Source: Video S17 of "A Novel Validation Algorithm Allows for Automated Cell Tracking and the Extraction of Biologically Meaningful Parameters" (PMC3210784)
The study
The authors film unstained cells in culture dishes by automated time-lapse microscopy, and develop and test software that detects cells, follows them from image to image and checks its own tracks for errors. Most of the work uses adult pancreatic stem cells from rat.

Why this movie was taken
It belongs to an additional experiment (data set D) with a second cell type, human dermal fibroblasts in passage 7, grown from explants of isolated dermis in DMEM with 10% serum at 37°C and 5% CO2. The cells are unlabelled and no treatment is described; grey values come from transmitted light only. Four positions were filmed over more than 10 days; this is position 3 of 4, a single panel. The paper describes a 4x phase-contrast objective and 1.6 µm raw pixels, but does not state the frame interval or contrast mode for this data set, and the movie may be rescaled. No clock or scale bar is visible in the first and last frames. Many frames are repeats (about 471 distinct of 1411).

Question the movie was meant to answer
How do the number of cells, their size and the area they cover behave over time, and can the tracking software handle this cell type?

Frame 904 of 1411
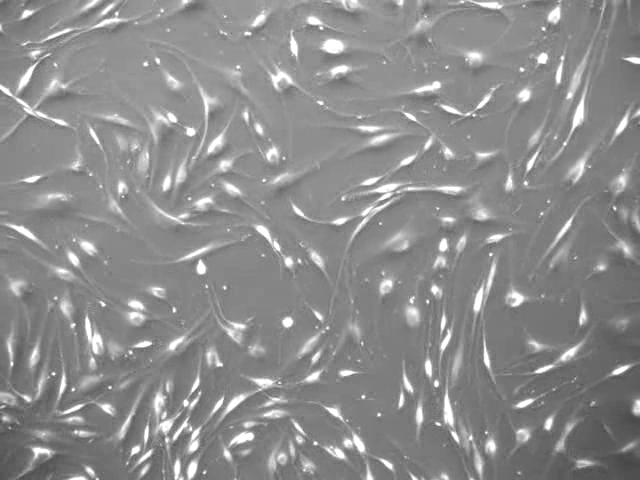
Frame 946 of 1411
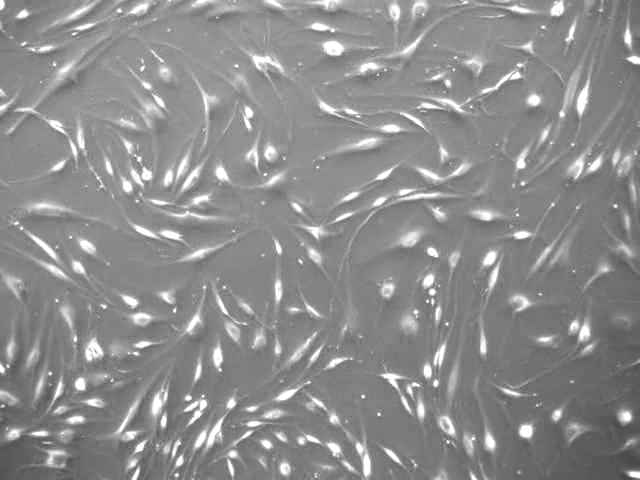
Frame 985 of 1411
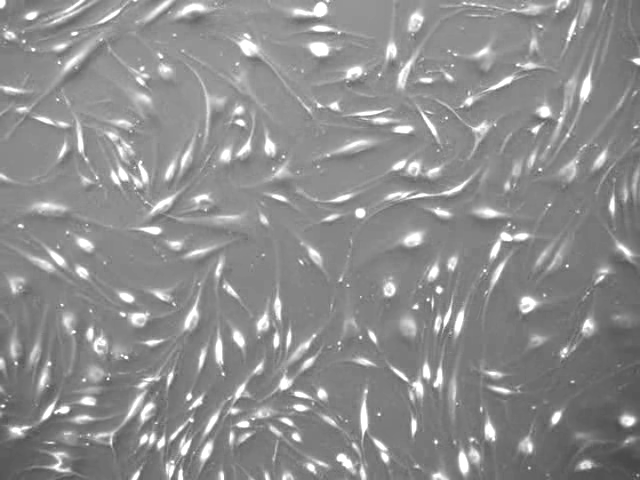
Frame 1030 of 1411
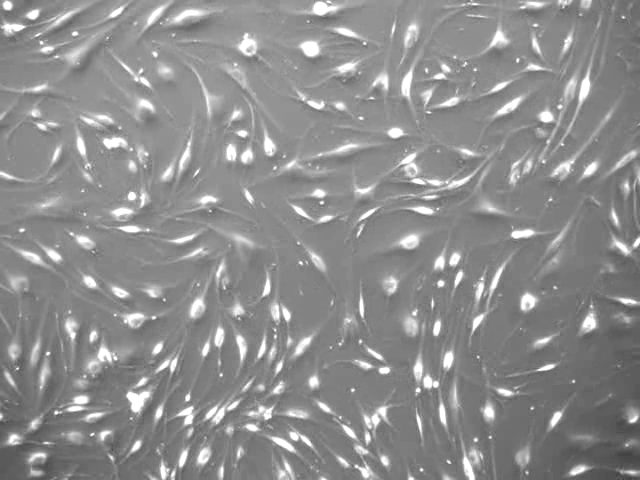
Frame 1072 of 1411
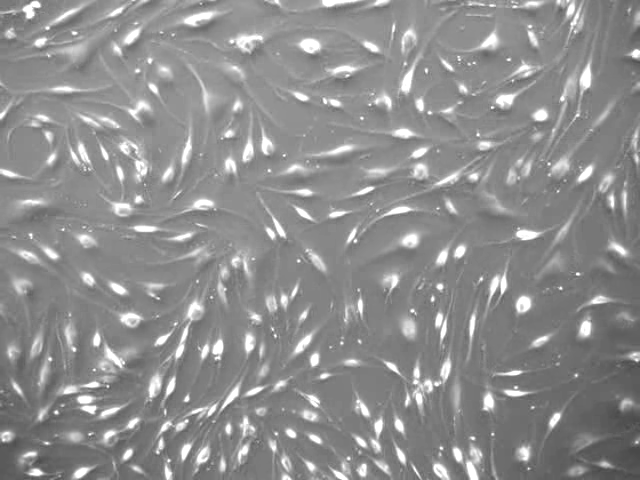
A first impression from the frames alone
One fibroblast stays at one site for days, undivided, while its neighbours stream around it. A compact body with a darker centre and bright rim lies at nearly the same place inside the arc in every contact-sheet frame from 887 to 1411. It may already be there around frame 793 as a less rounded cell. At the inferred interval this is more than three days, while neighbours enter, stack, cross and leave. The notes follow it only late and only as 'not an ordinary mitosis'. Its immobility looks as striking as its failure to divide. Neighbours curve around it and the area beside it stays thinly occupied, so it could be a passive obstacle that helps hold the arc, or the centre of a broad, very thin cell whose faint margin excludes others. A senescent, stalled, binucleate or poorly attached cell would also fit. That it shapes the arc is inference. A replacement cell at the same site cannot be fully excluded from sampled frames.

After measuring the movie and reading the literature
One skin cell sits still, rounded and undivided
One skin fibroblast really does stop, round up and stay at one spot without dividing for about three and a half days; similar long-staying cells are seen in the sister films, and although this cell is unusually round and large, there is no evidence that it holds the curved band of neighbours around it in place.

First, what cannot be shown. Whether this cell is senescent, and whether it shapes its surroundings, need markers and ablation; neither exists here. The indirect tests of shaping mostly came out against it.

What is seen is one cell. In every kept image from frame 889 to 1411 (175 images) a single compact body stays in the lower-left bowl, with no division, no gap and no step above 3 px, and a net shift of 5 px. It arrived as a migrating spindle, tracked from frame 622, rounded up at about frames 769-787 and was brushed by a passing cell. Figure S2 covers about 235 h, so the images are about 30 min apart: about 3.6 days in place and 5.5 days undivided.

Is it unusual? In stillness, moderately. It is fifth of 42 full-length tracks, 7 of which are comparably still; the sister movies give 15/80, 10/67 and 7/65, although only about half of the montaged sister cases are clear single cells. Between frames 1021 and 1201 only 16 of 165 tracks were as slow, but 62 of 188 later. In shape it does stand out: at the end 2 of 176 are as round and 10 of 188 larger. Meanwhile the population slows about threefold and rounds up in all four movies, and the published curve for this position flattens. From 889 on, cell density rises only about 1.3-fold, so not dividing then is common; from 622 the rise is about 1.7-fold, so the full undivided period is less ordinary. This position is also the sparsest of the four, which weakens a pure crowding account. I favour density-related slowing (about 60%), with stable arrest or senescence the main rival (about 30%).

The arc does bend around the site: alignment reaches the 99.5th percentile of grid points late. But it was at the 97.4th percentile in frames 601-690, before the cell settled, and fell to the 92nd while the cell sat there. Of 22 sitters measured in four movies, 17 show little or no curved alignment. Neighbours are not clearly excluded. A passive cell in a bowl between two bundles fits best.

The source paper reports only population averages for these cells. Spindle-to-compact change with loss of motility is known in rat fibroblasts (PMC8478414), and arrested fractions in human fibroblast cultures (PMC3413708). What remains is one well-followed example.

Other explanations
(1) Senescent or stably arrested fibroblast (about 30%, can overlap). For: passage 7, early stop, among the largest and roundest bodies, undivided for 264 images. Against: body area does not grow while it sits. No marker, so untested.
(2) Binucleate, poorly attached or dying cell (about 8%). For: very round and bright late. Against: no detachment or fragmentation to the last frame. Nuclei are saturated and not resolved.
(3) Different cells in turn (<2% after frame 889): excluded by full-rate tracking.
(4) It organises or holds the arc (about 6%). For: alignment around the site is high, at the 99.5th percentile of 1472 grid points in frames 1156-1411, and the local maximum lies at or near the cell in 1171-1261. Against: the site was already at the 97.4th percentile (T 0.28) in 601-690, when this cell was a spindle about 30 px away; alignment then fell to T 0.12-0.13 (92nd percentile) while the cell sat there (889-1155) before rising to 0.22. It is one-sided, and 17/22 sitters have late T of 0.1 or less. Ablation cannot be done on a movie, so causation is untested.
(5) It excludes neighbours (about 5%). For: nearest-neighbour distance at the 60th-91st percentile in four of five sampled times. Against: 7th percentile at the fifth; cells within 45 px at the 39th-80th percentile; two detections within 15 px.
(6) Debris or optical artefact (<1%): it arrives as a migrating cell.

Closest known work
Nearest opened: PMC8478414 (passages): confined rat embryonic fibroblasts lose motility and change from spindle to compact. Same: spindle-to-compact change as motility falls. Differs: rat line, micropatterned islands, 24-48 h, collective. Left as new: only one human dermal fibroblast followed for days, rounding early.
PMC3413708 (opened, passages): human fibroblast cultures modelled as proliferating, reversibly arrested and senescent fractions. Same: non-dividing cells are expected. Differs: growth curves and markers, no motility.
PMC3210784 (source, opened): area falls with density in HDFs and stem cells; lifetime rises with density in stem cells.
Not opened, abstract openings only: PMC4298362 (contact-inhibited cells arrest without senescence); PMC10372565 (fibroblast alignment and division at imposed defects).

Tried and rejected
A backward centroid tracker jumped to the touching companion before about frame 907 and was discarded there. The first run on the sister movies printed nothing and was rerun with a faster background. Tangential order was validated on a synthetic ring (T=0.95) and later against 1472 grid points. My first statement that its late speed is near the population median is softened: 2.2 against 3.2 px, 62/188 as slow. Crowding around sitters is inconsistent: sparser in main and partly S18, denser or equal in S15. Limits: full-length tracks favour slow cells, so sitter counts are not population rates; Rg <6 px was chosen after looking; detections include debris; bodies are saturated; neighbour division rate was not measured and ablation or markers cannot be tested here.

